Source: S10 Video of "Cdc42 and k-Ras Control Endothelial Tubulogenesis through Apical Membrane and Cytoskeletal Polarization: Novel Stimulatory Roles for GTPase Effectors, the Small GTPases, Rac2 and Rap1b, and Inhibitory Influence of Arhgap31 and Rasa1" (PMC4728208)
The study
The authors place human umbilical vein endothelial cells as single cells in 3D collagen type I gels with defined growth factors (SCF, IL-3, SDF-1α, FGF-2) in serum-free medium, an assay of vascular tube assembly. They use siRNA to lower small GTPases, their regulators and effectors, and test what each does in the assay.

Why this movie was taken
It is one of a set of real-time movies comparing control siRNA with single and combined siRNAs. Here the cells were treated with two siRNAs together, against Cdc42 and Rap1b. Single panel, greyscale transmitted light, 20X objective, no fluorescent marker; cells above or below the focal plane look blurred. The recording covers about 72 h in the gel; the frame interval is not stated, and no clock or scale bar is visible in the frames seen. Playback is 7.7 frames/s, and many frames in the file are repeats.

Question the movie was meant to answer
How do endothelial cells treated with both siRNAs behave in the 3D collagen gel over 72 h, in movement, shape, contacts with one another and any multicellular structures?

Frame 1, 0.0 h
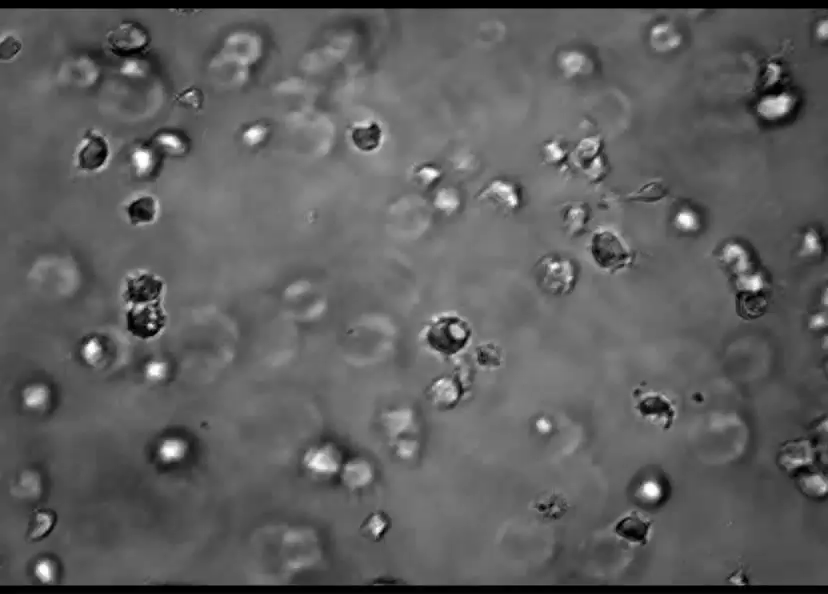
These human umbilical vein endothelial cells are suspended singly in collagen I, where survival and morphogenesis depend on the gel and on SCF, IL-3, SDF-1α and FGF-2. In other work in this kind of assay, the cells grip collagen through integrins such as α2β1, use MT1-MMP to clear tunnels through it, and fuse pinocytic vacuoles into a lumen while neighbours join into multicellular tubes. Cdc42 is known to support this through Pak kinases and the Par polarity complex. Rap1b supports integrin adhesion and VE-cadherin junctions, so lowering both tests whether cells can still polarize, open lumens and stay joined.

Most cells are still rounded and scattered at different depths, as expected soon after embedding, before they have pulled on or digested much matrix. A few have started to engage the collagen: one is spindle-shaped with a thin tail, and several have short, pointed or ragged edges. Some cells touch in pairs or small clusters, which could be chance seeding, since transmitted light cannot show junctions. One round cell holds a clear, round inclusion, possibly a vacuole. No tube or multicellular lumen is present, and small, dark, ragged bodies may be dying cells or fragments. Nothing here can yet be attributed to the knockdown.

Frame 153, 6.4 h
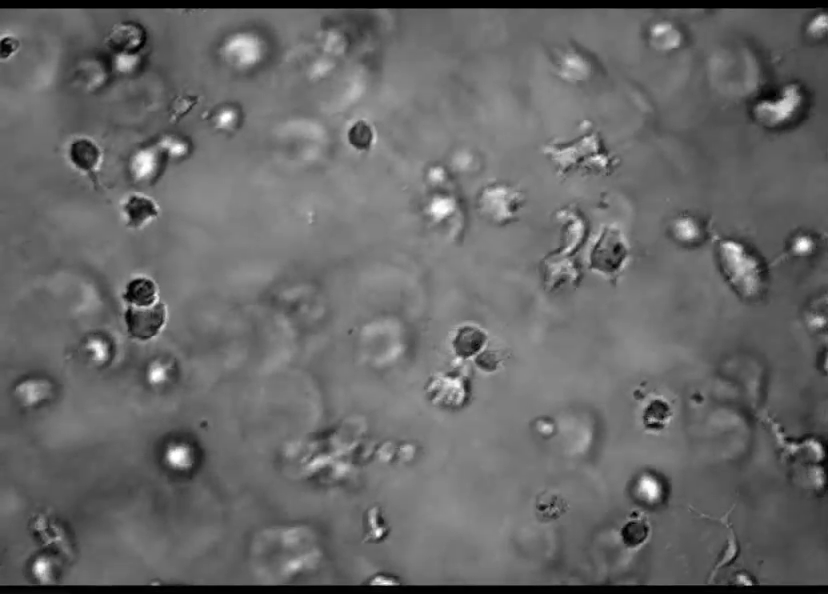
A minority of the endothelial cells are now probing and pulling on the collagen, so the double knockdown has not abolished protrusion or motility. Near the lower edge, a cell sends out a long, branched process from about 4 h. The original spindle cell lengthens until about 3.5 h, then collapses to a short body by 4.6 h, and one cell of a touching pair stretches into a spindle and rounds up again within about an hour. Such reversals suggest actin-driven extension, probably through remaining Rac or Cdc42 activity, without stable adhesion or polarity, though early control cells may also do this.

The stacked cells at the far side have compacted into one elongated body, and thin processes now span the gaps to its neighbours. This could be early assembly, but contact does not prove junctions. The clear inclusion noted earlier shrank to a small spot within the first hour, before its cell had become visibly smaller, so it did not mature into a lumen; a vacuole emptying or being taken apart would fit. Most cells remain round, and no tube is evident.

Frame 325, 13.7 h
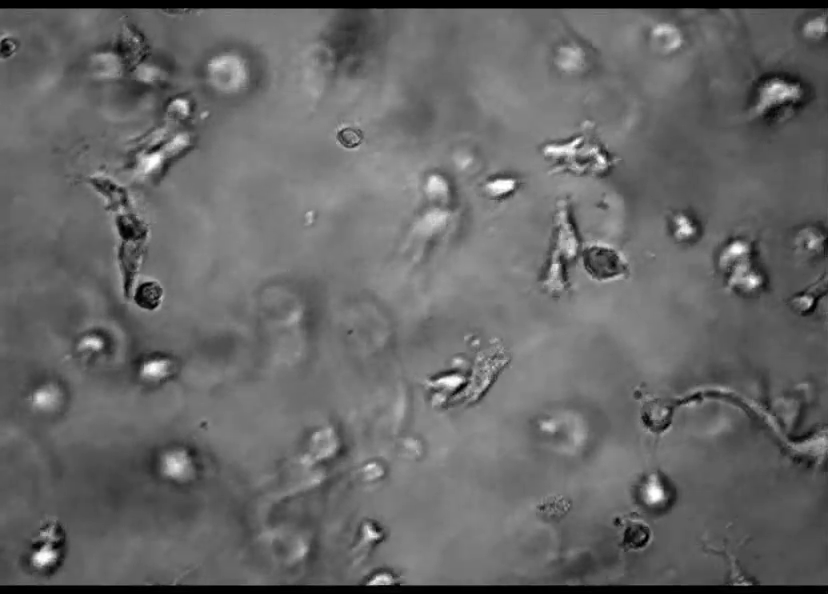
The endothelial cells are now migrating and meeting, so the double knockdown still permits motility and early contact-making. The clearest case is the stacked dark pair: its larger cell sends a thin process toward a neighbour by 8.8 h, has left its round partner and joined that neighbour by 10.3 h, and the tailed cell then arrives. By 13.7 h the three form a short cord whose lower tip touches the old partner again. Near the far edge, a cell's process lengthens into a thick, curved extension that reaches a round cell. The cell that held the early inclusion swells with its small neighbour and joins a granular cell by 11.7 h, making a ragged cluster. Residual GTPase or Rac activity probably drives this, with matrix tension or tracks possibly guiding it.

Contacts are not reliably kept. Two ragged cells bridge from about 7.6 to 11.3 h, then separate, and the body I described as compacted now shows two rounded lobes, weakening the case for assembly there. Weak junctions would fit, but so would normal early remodelling. One isolated cell puts out a brief process at each end at 9.5 h, then shrinks to a small round body; it could be retracting or in poor health. No lumen is evident.

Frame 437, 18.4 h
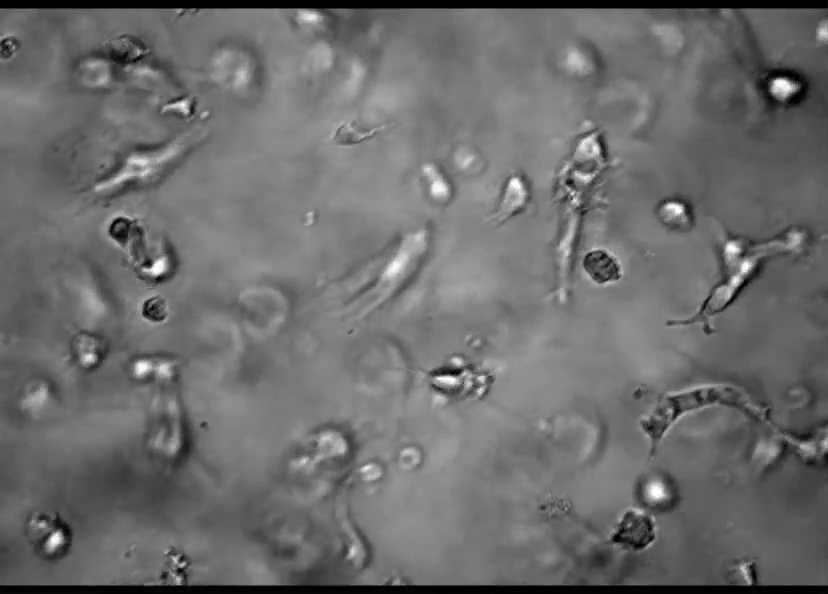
The endothelial cells are now joining into short multicellular chains, though some joins still fail, so the double knockdown has not blocked motility or pairing. Beneath the left-hand cord, two round cells send parallel processes across the gap between 15.3 and 16.1 h and stay linked. The ragged cells and the spindle cell below them align from 15.3 h into one elongated chain. The two-lobed body near the far edge stretches, branches and reaches a neighbour by 18.4 h, partly restoring the case for assembly there. From the lower edge, a cell extends to a dark round cell, then draws in against it as a compact cluster.

Continued Rac-driven protrusion followed by actomyosin pulling would explain this extend-then-shorten pattern. Stability remains poor: the three-cell cord contracts into rounded bodies joined by a thin strand, and its lower tip lets go of the old round partner by 17.7 h, which fits weak integrin or cadherin adhesion but also ordinary remodelling. The isolated cell that had shrunk sends out a process by 17.7 h, so it is alive.

The curved extension thickens and shows internal compartments, possibly vacuoles or an incoming cell body; I cannot call it a lumen.

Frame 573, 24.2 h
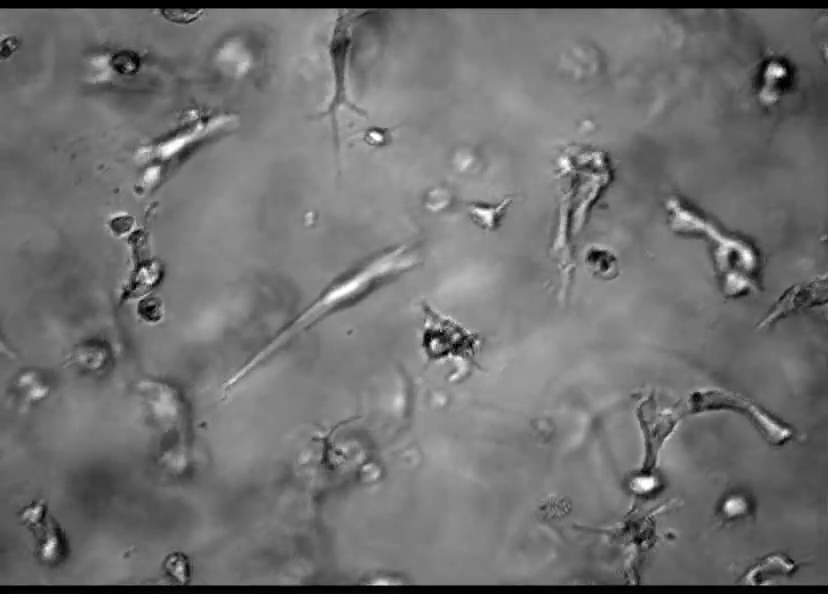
The endothelial cells are extending strongly, but partners are exchanged more readily than kept. The central cell replaces several parallel processes with one long taper between 18.4 and 21.3 h and holds it to 24.2 h, so front-rear polarity is possible, probably through residual Cdc42 or other Rac-driven signalling. The ragged cluster beside it extends a process to its blunt end from about 21.7 h, then withdraws it by 24.2 h.

The curved extension draws in to a short body by 20.5 h, still tied to its far neighbour by one thread; that neighbour rounds up, then moves in along the thread and joins the body by 24.2 h. Its compartments were therefore unlikely to be an established lumen, and the thread shows that a stretched contact can guide a cell back. The other arm thickens onto the round cell below, forming a chain with the now-branched dark cell. The branched body near the far edge takes in a round neighbour, and a branched cell from the upper edge reaches the small isolated cell.

The dark cell beside the upper ragged cells changes abruptly at 21.3 to 21.5 h, its contents clumping inside a pale, blistered outline, so it has probably died.

Weak integrin or cadherin anchorage could explain the turnover, but without controls so could ordinary remodelling. No continuous lumen is evident.

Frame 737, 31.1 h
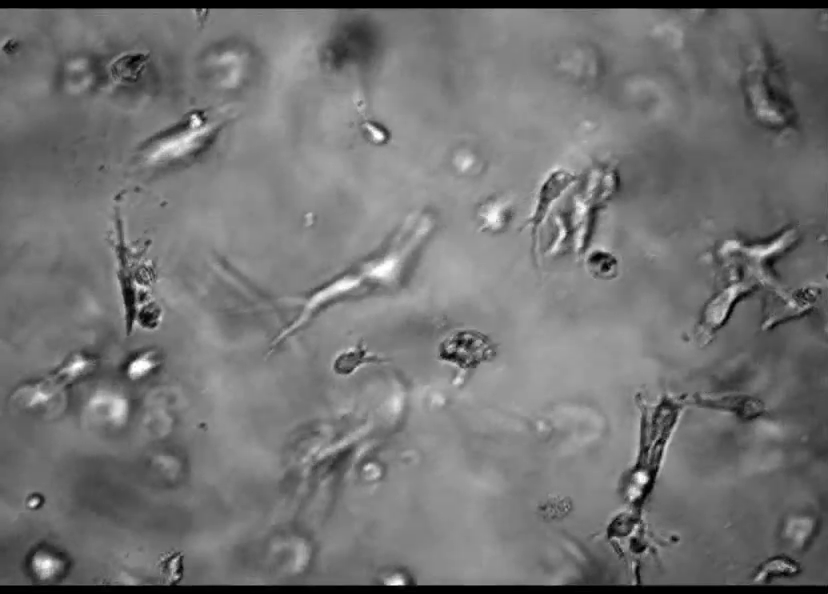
The endothelial cells stay highly motile, but many cannot hold a shape or partner for long. The central cell's long taper collapses into a short two-lobed body by 25.3 h, then regrows along a similar axis by 31.1 h, so its earlier polarity was not stable. Contraction outpacing weak integrin anchorage would fit, with old matrix tracks possibly guiding regrowth. The left-hand cord reaches the elongated cell above by 26.5 h, loses both partners by 27.6 h, rounds up with bleb-like edges, then returns to the same round cell and stretches alongside it. The ragged cluster bridges to the central cell at about 27.6 to 30 h, then lets go.

One assembly does last: the chain containing the curved extension persists throughout. Its dark cell reaches the isolated round cell by 26.5 h and draws it in by about 28 h. A clear space opens between two strands at the chain's bend from about 25 h and is closed by 29 h, and the branched body near the far edge repeatedly forms a ring around a darker centre, seen at 27.3, 28.5 and 29.2 h but gone by 31.1 h. These could be short-lived lumen attempts, or only gaps between cells; neither becomes a continuous lumen.

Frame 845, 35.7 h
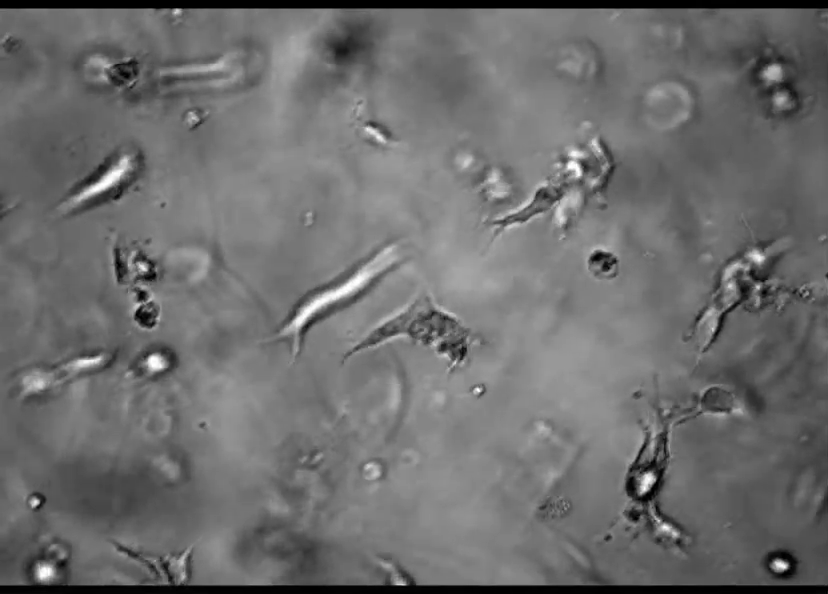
The endothelial cells are still cycling between extension, collapse and new contact, so the weak point looks more like keeping an extension than starting one. The left-hand cord loses its long spindle shape between 31.1 and 32.6 h and stays a compact, jagged body beside the round cells, with shed specks around its former tip. Actomyosin pulling against poorly held integrin adhesions would explain this, though declining health could too. The elongated cell above lets go by 33.4 h of the small round cell at its tip, a neighbour that had been there independently before they met, and re-extends toward the opposite side.

Joining also continues: the small tailed cell reaches the ragged cluster at about 34.1 to 34.9 h, and they become one tapered body by 35.7 h, although fusion or junctions cannot be shown. The central cell keeps its regrown axis, now with a forked tip. The persistent chain survives, but its side arm thins as the end cell rounds. Its bright, dark-rimmed swelling lies where the chain took in a round cell at about 22 h, so it is most likely that cell rather than a vacuole; no continuous lumen is evident.

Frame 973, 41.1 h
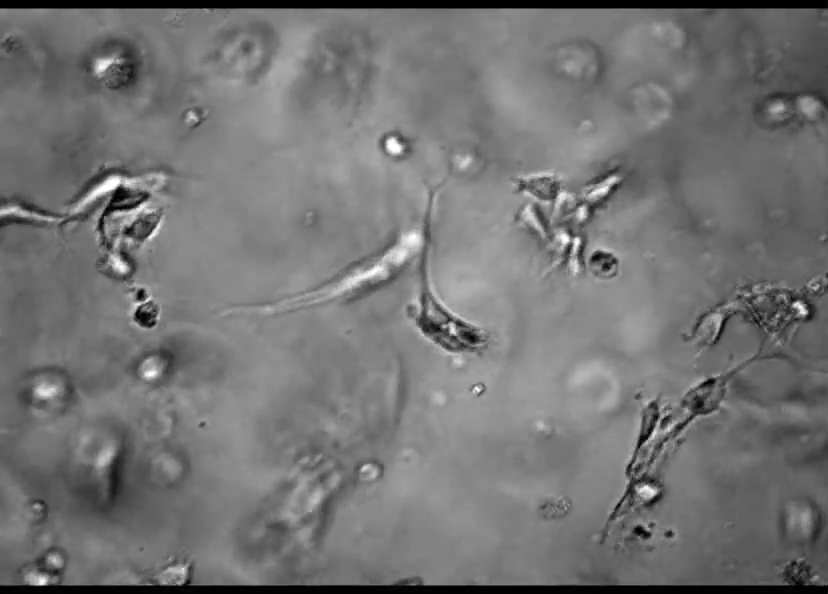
The endothelial cells are now linking earlier groups into larger networks, so the double knockdown still permits multicellular assembly. The ragged cluster drops its old process by 36.5 h, sends a new one to the central cell's blunt end by about 38.4 h, then pushes it past that contact by 41.1 h. The central cell first loses its fork, then lengthens steadily away from the contact. Contact-guided repolarization driven by residual Cdc42 or Rac could explain this, though matrix tension or chance could too.

The jagged left-hand body opens into two spread cells by 38.4 h and meets the elongated cell above and a bright round cell below by 41.1 h, weakening my suggestion of declining health. The persistent chain straightens and reaches the branched body near the far edge, losing its lower arm.

Retraction continues: the upper cluster withdraws its long process into a short-armed star. Spaces between cells are visible, but no continuous lumen is evident.

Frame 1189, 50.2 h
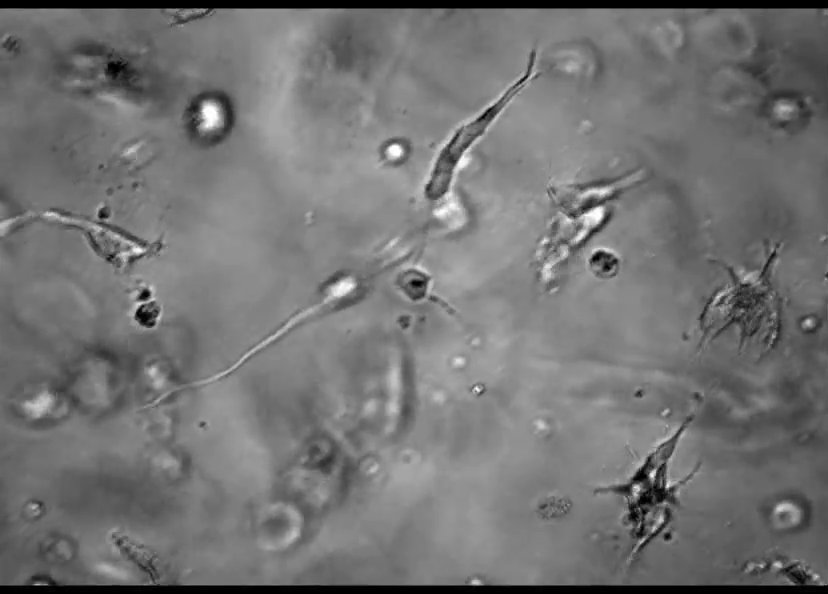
The endothelial cells are now pulling their larger groups apart while individual cells still elongate and migrate, so holding contacts fails more clearly than moving. The ragged cluster thickens its forward process until about 45.6 h. Its elongated leading part then moves off, leaving a small dark body behind by 48.7 to 50.2 h. That body has its own outline from 42.3 h and a dark spot and thin process of its own by 47.5 h, so the merger I described at 35.7 h was probably two adjoining cells, although a torn-off rear is not excluded. The central cell re-aims its taper from 42.6 h and extends it far beyond its old reach, its body shifting the same way as the shared contact thins.

The persistent chain shortens and keeps a thick link to the branched body until about 47.5 h; the link thins to a thread by 48.9 h and is gone by 50.2 h, leaving two compact, spiky bodies, so the larger network I reported was transient. A cell also leaves the left-hand group by 47.2 h and rounds up by 50.2 h, while the spread cell it left draws in its upper edge, shedding specks.

Actomyosin pulling against weak VE-cadherin junctions or integrin anchorage, as low Rap1b might cause, could explain this, but declining survival might contribute. No lumen is evident.

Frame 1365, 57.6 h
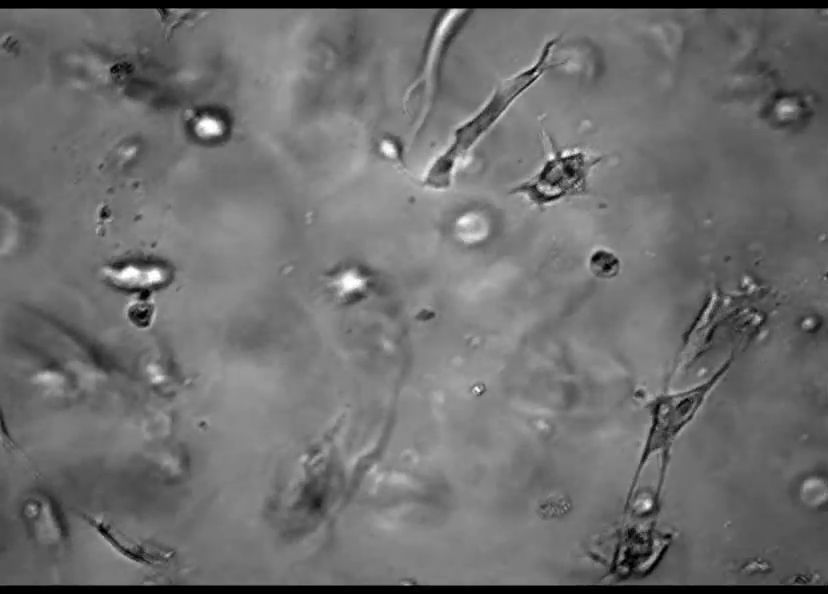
The endothelial cells keep collapsing and re-extending, but one pair of separated groups now rejoins, so the double knockdown has not ended assembly. The central cell loses its long taper between 51.4 and 52.7 h and rounds up by 55.1 h; the left-hand elongated cell also retracts into a compact body. Actomyosin contraction outrunning weak integrin anchorage, as low Rap1b might cause, would explain this speed.

The upper elongated cell sends a thin strand back to the small dark body by 50.6 h, draws down onto it by 52.1 h, then re-extends the opposite way by 55.1 h. The body's dark spot stays distinct inside the shared outline until about 56 h, so overlap or engulfment of a neighbour is possible, though a stretched rear being taken back would look similar.

The branched body near the far edge lengthens from about 53.4 h and sends a cell down between two strands, which meets the remnant of the persistent chain by 56.4 h, so that separation was reversible. Residual Cdc42 or Rac could drive this, with old matrix tracks guiding it. The paired strands enclose gaps, but no continuous lumen is evident.

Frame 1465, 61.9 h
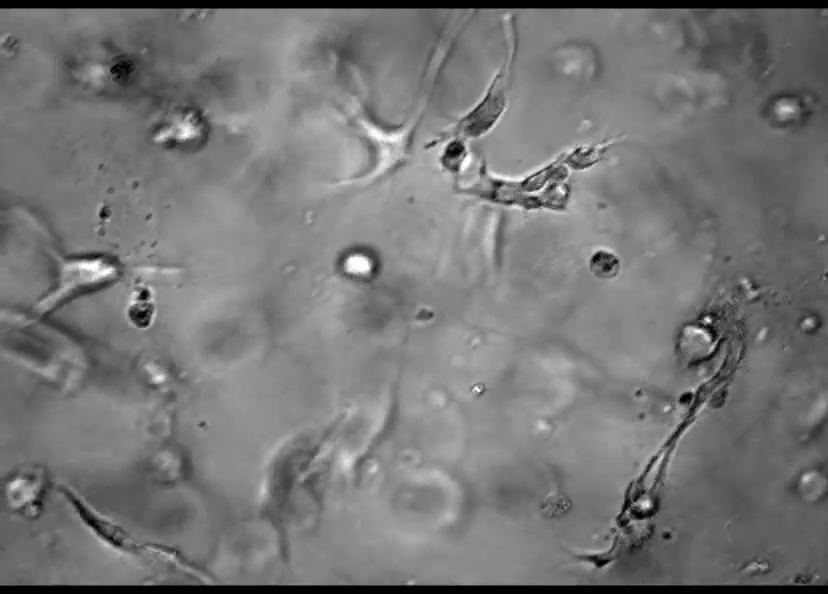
The endothelial cells keep breaking and remaking contacts, so low Cdc42 and Rap1b still leave motility and reassembly intact. The upper elongated cell pulls off its blunt end by 59.2 h, leaving the small dark body, which rounds and darkens; it then reorients and sends a process back by 61.1 to 61.9 h. This repeated parting fits either a weakly joined separate cell or a torn rear. The spiky cell alongside stretches toward the same body from 59.0 h and reaches it by 61.9 h. Beside them, a branched cell from the upper edge reaches the small isolated cell at about 59.6 h, the isolated cell drops its thread to the dark body, and the two spread into a star shape by 61.1 h. A new short chain is forming from these four neighbours.

The far-side chain keeps its link, but one strand's cell rounds up after 61.2 h and opens the gap the strands had enclosed for about seven hours. That gap was therefore probably space between cells, not a stable lumen. Actomyosin contraction against weak integrin or VE-cadherin anchorage could explain this, though only controls could show it is abnormal.

Elsewhere, the lower-left cell lengthens steadily into a spindle, while the former central cell stretches, then rounds.

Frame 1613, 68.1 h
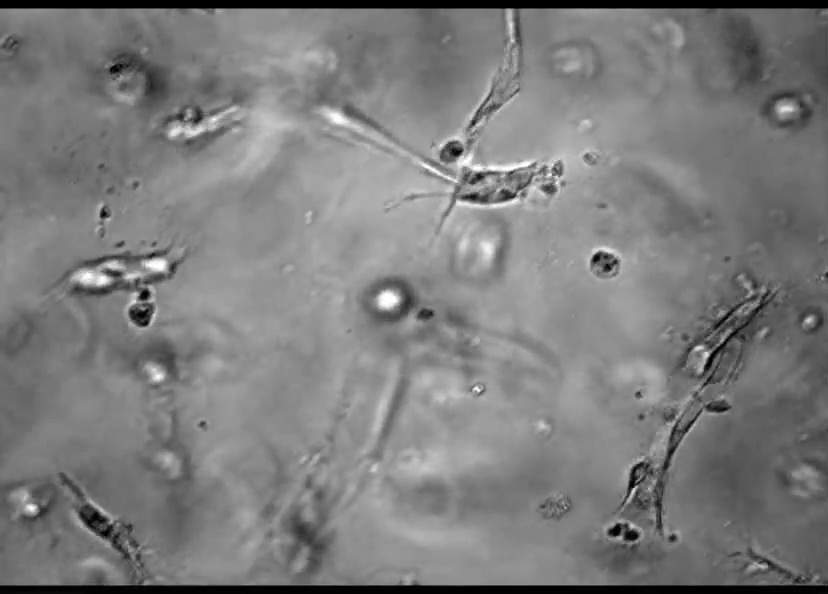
The endothelial cells are building one new chain while single cells still collapse and restart. The star-shaped cell touches the upper elongated cell by 62.9 h, draws in its arms to become a spindle, and by 65.0 h meets both it and the spiky cell. That link breaks, or thins out of sight, at 66.2 to 66.4 h, is remade by 66.7 h and lengthens into a straight bridge by 68.1 h, as a cell on its other side extends toward it. Residual Cdc42 or Rac could drive this, with collagen tension perhaps aligning the cells.

The small dark body is covered at 65.0 to 67.1 h but separates again in place by 67.9 h, so being overlapped now seems likelier than lasting engulfment. The spiky cell's far end breaks up from about 63.3 h into small, round, dark bodies, probably fragments or a dying neighbour, so cell loss accompanies this new assembly.

The far-side chain bunches, then stretches into a straight cord by 67.1 h, leaving dark bodies at its lower end. The lower-left spindle collapses between 65.0 and 66.0 h and re-extends by 68.1 h, again suggesting contraction against poorly held adhesions. The former central cell stretches, shifts and rounds. No continuous lumen is evident.

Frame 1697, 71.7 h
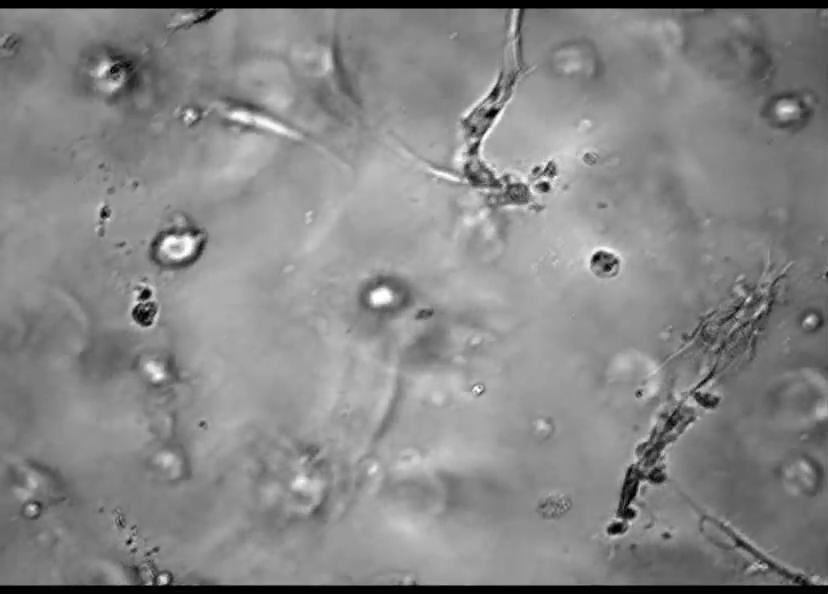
The endothelial cells end the recording still reaching, contracting and re-joining, with no continuous lumen evident, so this double knockdown leaves motility while durable tube assembly is not seen. The upper elongated and spiky cells close up into one bent cord from 68.7 h. The small dark body lengthens beside them from 68.6 h into a pointed spindle with its dark spot still inside, then merges with the cord's outline by about 71.4 h, so it is more likely a living neighbour than a torn fragment. The straight bridge thins to a thread by 71.7 h as its cell body draws away. Beyond it, another cell lengthens toward the bridge, moving off the same small round cell it had touched and left at 33.4 h.

Contraction is also active: the left-hand spindle holds until 69.9 h, then rounds up by 71.7 h, and the lower-left spindle leaves a trail of specks. The far-side cord bunches below and frays above into fine strands, perhaps retraction fibres or tensed collagen, while a cell from the lower edge extends a long process toward its base. Residual Cdc42 or Rac could drive extension, and weak integrin or VE-cadherin anchorage could explain the losses, but only controls can show this is abnormal.

